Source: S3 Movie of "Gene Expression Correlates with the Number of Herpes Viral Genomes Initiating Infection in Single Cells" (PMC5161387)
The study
The authors infect cultured cells with herpes simplex virus 1 (HSV-1) recombinants carrying fluorescent protein genes or DNA barcodes, and ask what makes viral gene expression differ between individual cells, including the part played by the incoming viral genomes and by the host cell.

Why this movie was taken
It follows the colours of individual infected cells over time. Vero cells (green monkey kidney) were infected with an even mixture of three HSV-1 recombinants at a multiplicity of infection of 100. Each recombinant expresses one fluorescent protein, mCherry (red), EYFP (yellow) or mTurq2 (cyan-blue), with a nuclear localization tag, under the CMV promoter. Fluorescence reports expression from the viral genomes, and a cell's hue reflects its mixture of the three proteins. The exact display colours are not stated; the paper's colour plot uses red, green and blue. Single merged panel, epifluorescence, one image every 15 min for 16 h; no clock is printed. Scale bar 20 µm.

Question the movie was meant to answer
How do the brightness and hue of individual cells behave over the course of infection with the three viruses?

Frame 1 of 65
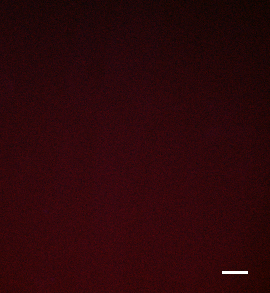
The system is a layer of Vero cells, each offered roughly a hundred infectious HSV-1 particles, about a third carrying each reporter. In HSV-1 infection generally, the virion fuses with the cell, its capsid rides microtubules to a nuclear pore, and the linear DNA is injected into the nucleus. There, host factors tend to silence it with chromatin while viral proteins such as VP16 and ICP0 favour transcription; genomes that win are transcribed by host RNA polymerase II and later replicated. Here the CMV promoter drives mCherry, EYFP or mTurq2, and the localization tag gathers each protein in the nucleus. A nucleus's brightness should therefore report total viral expression, and its hue the balance among the three genome types. Earlier work from this field suggests that only a handful of incoming genomes are expressed per cell, so chance could tilt that balance; the movie can show whether it is set early or drifts.

For now no nucleus stands out, so the cells have not accumulated detectable reporter. The smooth haze, strongest in the mCherry display channel, ignores cell boundaries and is probably background, not expression. Genomes may still be travelling, or already being transcribed while the proteins are made and their chromophores mature; this frame cannot distinguish these.

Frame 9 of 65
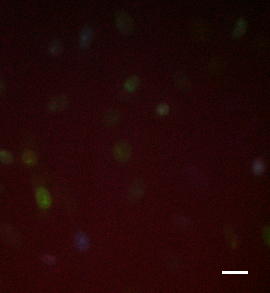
Viral genomes have now reached nuclei and are being expressed. Within about 45 minutes of the start of imaging the first few nuclei rise above background, and by 2 hours some two dozen are visible at very different brightnesses. The cells therefore differ in both onset and output: the brightest nucleus was among the first to appear, while others are only now emerging. Probable causes are differences in how many genomes escaped silencing, when they arrived, and how permissive each host cell is.

Hue already differs between neighbours. The brightest nucleus is probably EYFP-rich, a nearby one mTurq2-rich, and several look mixed, so the balance seems to be uneven from early on despite the even inoculum. Its bluish neighbour keeps its distinct hue as it brightens. The brightest nucleus shifts from its first tint, but background contributes heavily to dim nuclei, and mCherry may mature more slowly, so this need not mean a changed genome mix. Faint signal around that nucleus is probably reporter still in the cytoplasm, made faster than it is imported.

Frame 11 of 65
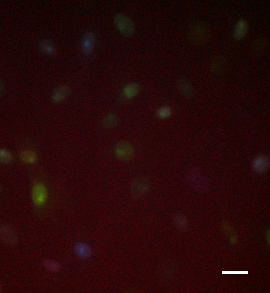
The infected nuclei accumulate reporter quickly: over these 30 minutes a typical nucleus gains about half as much again, and almost all of the rise comes from cells that were already expressing. The brightest EYFP-rich nucleus, its mTurq2-rich neighbour and the mTurq2-rich nucleus farther off add the most signal, but dim nuclei grow by a similar proportion. One faint nucleus, probably mixing mCherry and mTurq2, becomes easier to make out. Cells therefore seem to climb similar curves from different starting levels. Early starters keep their lead for now, as expected if onset time or the number of active genomes differs, though host capacity could do the same.

Hue mostly holds as brightness grows: neighbours stay distinct, suggesting that each cell goes on drawing on the same set of genomes. One greyish nucleus turns bluer, probably as mTurq2 climbs above background.

Several nuclei hold a brighter patch that persists through the interval. It may be nucleolar, since basic localization tags often bind there, or a viral replication compartment; without a marker neither can be chosen. Nuclei still shift and turn, so these cells remain motile.

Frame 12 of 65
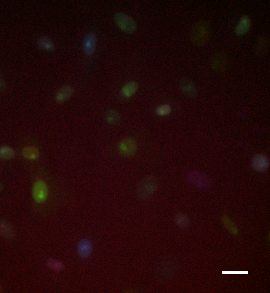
The infection keeps climbing at the same fast pace: in these 15 minutes a typical nucleus gains about a fifth more reporter, every nucleus that could be followed rises, and no new nucleus clearly joins them. The dimmer nuclei tend to gain proportionally more, yet the EYFP-rich cell remains brightest and the weakest remain barely above background. Such a steady rise suggests that viral transcription and translation are in full swing, although maturation of protein made earlier also contributes. Each neighbour keeps its hue. That fits continued expression from an unchanged set of genomes, but reporter already made persists, so a quarter of an hour is too short to reveal a modest shift in genome activity.

Inside the EYFP-rich nucleus, the concentrated patch stays in the same off-centre place and looks more sharply lobed. Comparable patches occur in EYFP-rich, mTurq2-rich and mixed nuclei, so they do not depend on one reporter. This mildly favours tag binding at nucleoli, though replication compartments remain possible.

The mTurq2-rich nucleus near the EYFP-rich one turns markedly with little displacement, probably pulled by its cytoskeleton. It keeps its hue, and its neighbours barely move, so this is that cell's own motion.

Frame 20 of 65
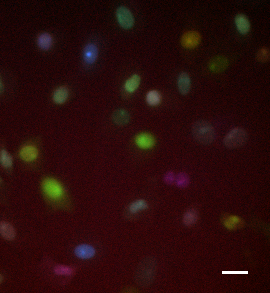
Infected cells keep expressing their viral genomes, and over these two hours a typical nucleus more than doubles its reporter. The central EYFP-rich nucleus rises steeply and overtakes cells that had matched it, while the dim nucleus above it lags, so an early lead only partly predicts later output. Replicating viral DNA may be multiplying templates in some cells, but host capacity could also differ. Hues mostly persist; two nuclei drift toward mCherry, probably as it emerges from background.

Two cells also appear to fuse. From 3.5 h a compact nucleus holding all three reporters flattens, travels about 29 µm in 45 minutes and loses roughly 30% of its EYFP and mTurq2, while the other nuclei followed gain. In the same minutes faint reporter spreads through a large, previously dark cell and collects in its nucleus, and the two nuclei come to lie side by side with similar EYFP and mTurq2; mCherry lags in the recipient. Sharing of one cytoplasm explains this best, so the second nucleus need not be a late starter. HSV-1 rarely fuses cells [PMC5962101], and no membrane marker proves it here.

In both bright EYFP-rich cells the nuclear patch gives way to nearly uniform signal, through nucleolar disruption, a brightening nucleoplasm or defocus. The mCherry/mTurq2 pair of lobes shares one hue, so it is probably a binucleate cell or one lobed nucleus.

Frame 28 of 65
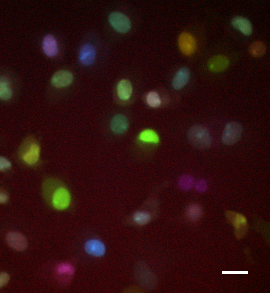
The infected cells keep making reporter over these two hours, typically half as much again, and laggards partly catch up: the dim EYFP/mTurq2 nucleus above the central EYFP-rich one more than doubles, and a dim EYFP-rich nucleus nearly does. Hues largely persist, so the active genome mix seems to stay fairly stable even as output grows. The probable fused pair is telling: its two nuclei, unequal in mCherry two hours ago, now hold all three reporters in nearly equal amounts, as expected if both import from one cytoplasm.

Cell architecture also changes. The central EYFP-rich nucleus becomes half-moon shaped within the last hour, while the other EYFP-rich nucleus turns compact and off-centre beside reporter-containing cytoplasm. Similar nuclear indentation and cytoplasmic signal appear in the EYFP/mCherry cell next to it. HSV-1 commonly reorganizes the cytoskeleton and rounds cells, so this is probably early cytopathic effect; saturated import or nuclear leakage could add cytoplasmic reporter.

The upper mTurq2-rich nucleus's spot becomes a streak. The EYFP patch loss was probably partly defocus, since internal structure returns when that nucleus sharpens. The mCherry/mTurq2 lobes rotate together by about half a turn, strengthening the case for one binucleate cell.

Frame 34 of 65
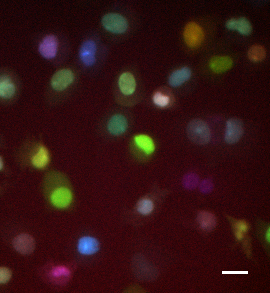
The infected cells are now changing shape while still adding reporter. Over these 90 minutes the signal per unit of nucleus rises only about 12%, but most nuclei also enlarge, by about a sixth in projected area, so a typical cell's total still grows by roughly a quarter. Swelling therefore dilutes a rise that is slowing but not over. The central EYFP-rich nucleus barely brightens, partly because the display is saturated there. Each cell followed keeps its hue, so a stable expressed genome mix remains the simplest reading, helped by persistence of earlier protein.

The swelling nuclei include EYFP-rich, EYFP/mCherry and mTurq2/EYFP cells. HSV-1 nuclei commonly swell as replication compartments expand, but flattening could contribute. Others deform: the pinkish-white nucleus becomes notched beside reporter-containing cytoplasm, one mTurq2/EYFP nucleus becomes two-lobed, and the central half-moon turns with its hollow still facing cytoplasm. Cytoskeletal or organelle rearrangement probably presses on them. The spindly EYFP/mCherry cell stretches into thin processes.

The bright EYFP-rich nucleus entering at the edge belongs to a cell whose cytoplasm was already expressing, so it is not a late starter.

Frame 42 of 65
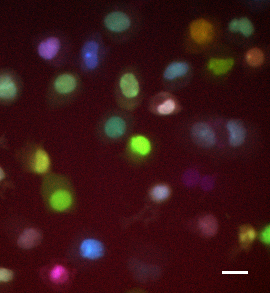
The infection has reached a phase where cell shape changes more than expression. Over these two hours a typical cell adds only about 15% more reporter, and the faint mCherry/mTurq2 pair dims by about a fifth, so low expressers do not simply catch up. Hues again hold, although stable older protein would mask a small shift in active genomes.

Adhesion and cytoskeleton are probably failing in some cells. The pale mTurq2-rich mixed cell moves roughly 15 µm, leaving thin processes behind like retraction fibres, and its nucleus looks brighter; rounding could concentrate or thicken the signal without new synthesis. The spindly EYFP/mCherry cell keeps its processes for most of the interval, then pulls in within about half an hour.

The central EYFP-rich nucleus gradually loses its hollow, so that indentation was reversible, while the mTurq2-rich nucleus above the pinkish-white cell becomes notched. Reporter-filled cytoplasm becomes clearer around both of these last two cells. The paired bluish-grey nuclei, probably joined by the earlier fusion, stay matched in all three reporters. The tinted patch between them is probably autofluorescent cytoplasm, because a similar patch marked the recipient cell before it contained any reporter.

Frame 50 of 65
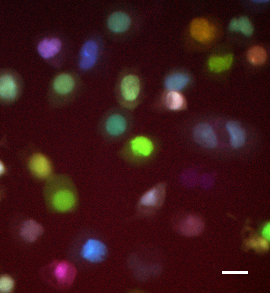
The infected cells now mainly remodel their shape and contacts, while reporter levels and hues largely hold through these two hours. Expression has probably plateaued in most cells, though stable protein would hide a fall in synthesis.

The pale mTurq2-rich mixed cell corrects my hint of failing adhesion: from compact and bright it re-spreads within about an hour into a spindle, extending back toward the processes it had left. Its nucleus dims as cytoplasm reappears, so the earlier brightening was probably thickening, not synthesis. The mauve mixed cell also migrates about 13 µm, mostly in the second hour.

The mTurq2-rich cell advances about 10 µm onto its pinkish-white neighbour in the first hour, and the neighbour hardly moves until they touch. Both keep their hues, so there is no sign of the reporter exchange seen in the earlier probable fusion. The pinkish-white nucleus's notch gives way to a rounder outline, while small bites deepen in the edge of the isolated mTurq2-rich nucleus. The mCherry/mTurq2-rich cell shows more extensive reporter-filled cytoplasm, from spreading, nuclear leakage or slowed import. In it and the pale spindle cell the cytoplasm is slightly richer in mCherry than the nucleus; haze, or less complete nuclear retention of mCherry, could explain that.

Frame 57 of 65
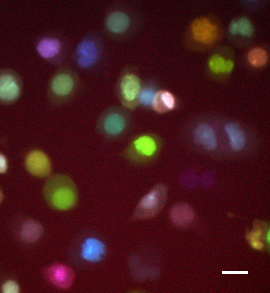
The infected cells still hold their hues and mostly their brightness, but they are rounding and moving, so late infection continues to change architecture more than the reporter mix. After about 45 minutes of little movement, the mTurq2-rich cell travels roughly 25 µm around its pinkish-white neighbour and ends wedged beside the EYFP/mTurq2 cell. All three stay distinct, again arguing against fusion. Its nucleus blurs, probably because the cell rises off the substrate.

The pinkish-white cell rounds up, with its nucleus pressed into a sharp-edged wedge against one side and reporter-filled cytoplasm on the other; the rounder outline noted earlier was therefore temporary. The upper EYFP-rich nucleus becomes two-lobed, perhaps under similar pressure from reorganized cytoskeleton or organelles.

The mCherry-rich cell draws in and the yellow EYFP/mCherry cell becomes round, consistent with cytopathic effect. In the pale spindle cell and the lower EYFP-rich cell, the cytoplasm brightens relative to the nucleus, suggesting nuclear leakage or weakened import, although thicker cytoplasm could contribute.

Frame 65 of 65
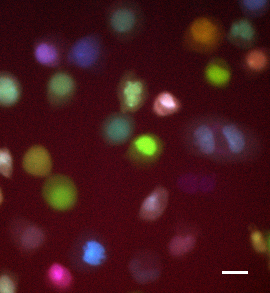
Late infection now appears to cost the layer a cell. The mTurq2-rich cell wedged between its EYFP/mTurq2 and pinkish-white neighbours is still bright after 15 minutes, then fades to a blurred smear and is gone within an hour. It was already blurring, so it probably detached from the substrate, though lysis could also release its reporter. Neither neighbour turns bluer, which argues against fusion or engulfment.

Other survivors show continuing cytopathic change. The EYFP/mTurq2 nucleus crumples and the isolated mTurq2-rich nucleus, already nicked along one edge, gains further notches, while the upper EYFP-rich nucleus loses its two lobes. In the lower EYFP-rich cell the nucleus blends further into cytoplasm while the cell's total signal stays about constant, so reporter is redistributed by leakage, or merely blurred by rounding out of focus. The round EYFP/mCherry cell becomes nearly uniform too. The mauve cell still migrates about 20 µm.

Brightness stays unequal and surviving cells keep their hues. Over 16 hours, then, expression rises and largely plateaus while each cell's colour is mostly set early, consistent with a limited, stable set of expressed genomes, although long-lived reporter would mask late shifts, and cell fusion can hand one cell's colour to another.

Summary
HSV-1 delivers its genomes to Vero nuclei, where the CMV promoter drives mCherry, EYFP or mTurq2. The proteins are made in the cytoplasm and gathered back into nuclei. No expression is detectable at 0 h. The first nuclei emerge within about 45 minutes of the start of imaging, and some two dozen are visible by 2 h at unequal brightness. Around 2.5 h a typical nucleus gains about a fifth every 15 minutes. Roughly two-thirds of the gain comes by 6.75 h, probably as active genomes, and perhaps their replicated copies, are transcribed. Output then rises more slowly, partly hidden by swelling nuclei, and largely levels off after about 10 h, although display saturation could hide gains in the brightest cells.

At about 3.5–4.25 h one expressing cell appears to fuse with a dark neighbour, whose nucleus then fills with the same reporters. From about 6 h, infection increasingly remodels the cells. Nuclei become notched or lobed, and cells migrate, retract, re-spread and round up as reporter becomes evident in the cytoplasm. This fits cytopathic effect, but there is no uninfected control. After 14 h one mTurq2-rich cell blurs and disappears, probably by detachment or lysis, while most cells remain fluorescent at 16 h.

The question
Brightness rises unequally and then mostly plateaus (frames 1, 12, 28, 50, 65). Early brightness predicts later output only loosely (rank correlation about 0.4 between frame 12 and frame 55, 0.8 from frame 28): the central EYFP-rich cell overtakes cells that had matched it, and the faint mCherry/mTurq2 pair later dims.

Hue differs between neighbours from frames 9–12. Some cells drift early, notably toward mCherry by frames 20–28, probably because it matures more slowly and emerges from the haze. After frame 28, hues largely hold, even between touching cells: a typical cell's colour shares shift by about 4% up to frame 57, against about 29% separating two typical cells. The clear exception is the probable fusion, where a cell receives another's colour.

The movie answers the question clearly for hue and brightness as displayed. It does not count expressed genomes, and stable proteins could mask late changes in transcription.

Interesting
1. Nuclear retention of reporter seems to fail unevenly. In the lower EYFP-rich cell the cytoplasm rises from about a third to half of nuclear brightness between frames 28 and 65 while the cell's total hardly changes late; the central one reaches only about 0.3. This could mean envelope leakage or impaired import; rounding and defocus are alternatives. Confidence: low to moderate. Test: confocal imaging with a nuclear-envelope marker and an independent import cargo.

2. Nuclei deform, sometimes reversibly. The central half-moon fills out by about 10 h, whereas the isolated mTurq2-rich nucleus is nicked from about 10–12 h and the EYFP/mTurq2 nucleus crumples by 16 h. Organelles or cytoskeleton may press on nuclei weakened by lamina disruption. Confidence: high for deformation, low for cause. Test: label lamins, microtubules and replication compartments, then perturb microtubules after genome delivery.

3. A probable cell fusion equalises colour. Between frames 15 and 18 one nucleus loses about 30% of its EYFP and mTurq2 while a dark neighbour's nucleus gains them; by frame 28 the two match in all three reporters and stay matched. Hue would then report the shared cytoplasm, not each nucleus's own genomes, and the second nucleus may express few or none. Fusion is rare in HSV-1 infection [PMC5962101]. Confidence: moderate to high for reporter sharing, moderate for fusion. Test: membrane labelling plus genome-specific RNA FISH in each nucleus.

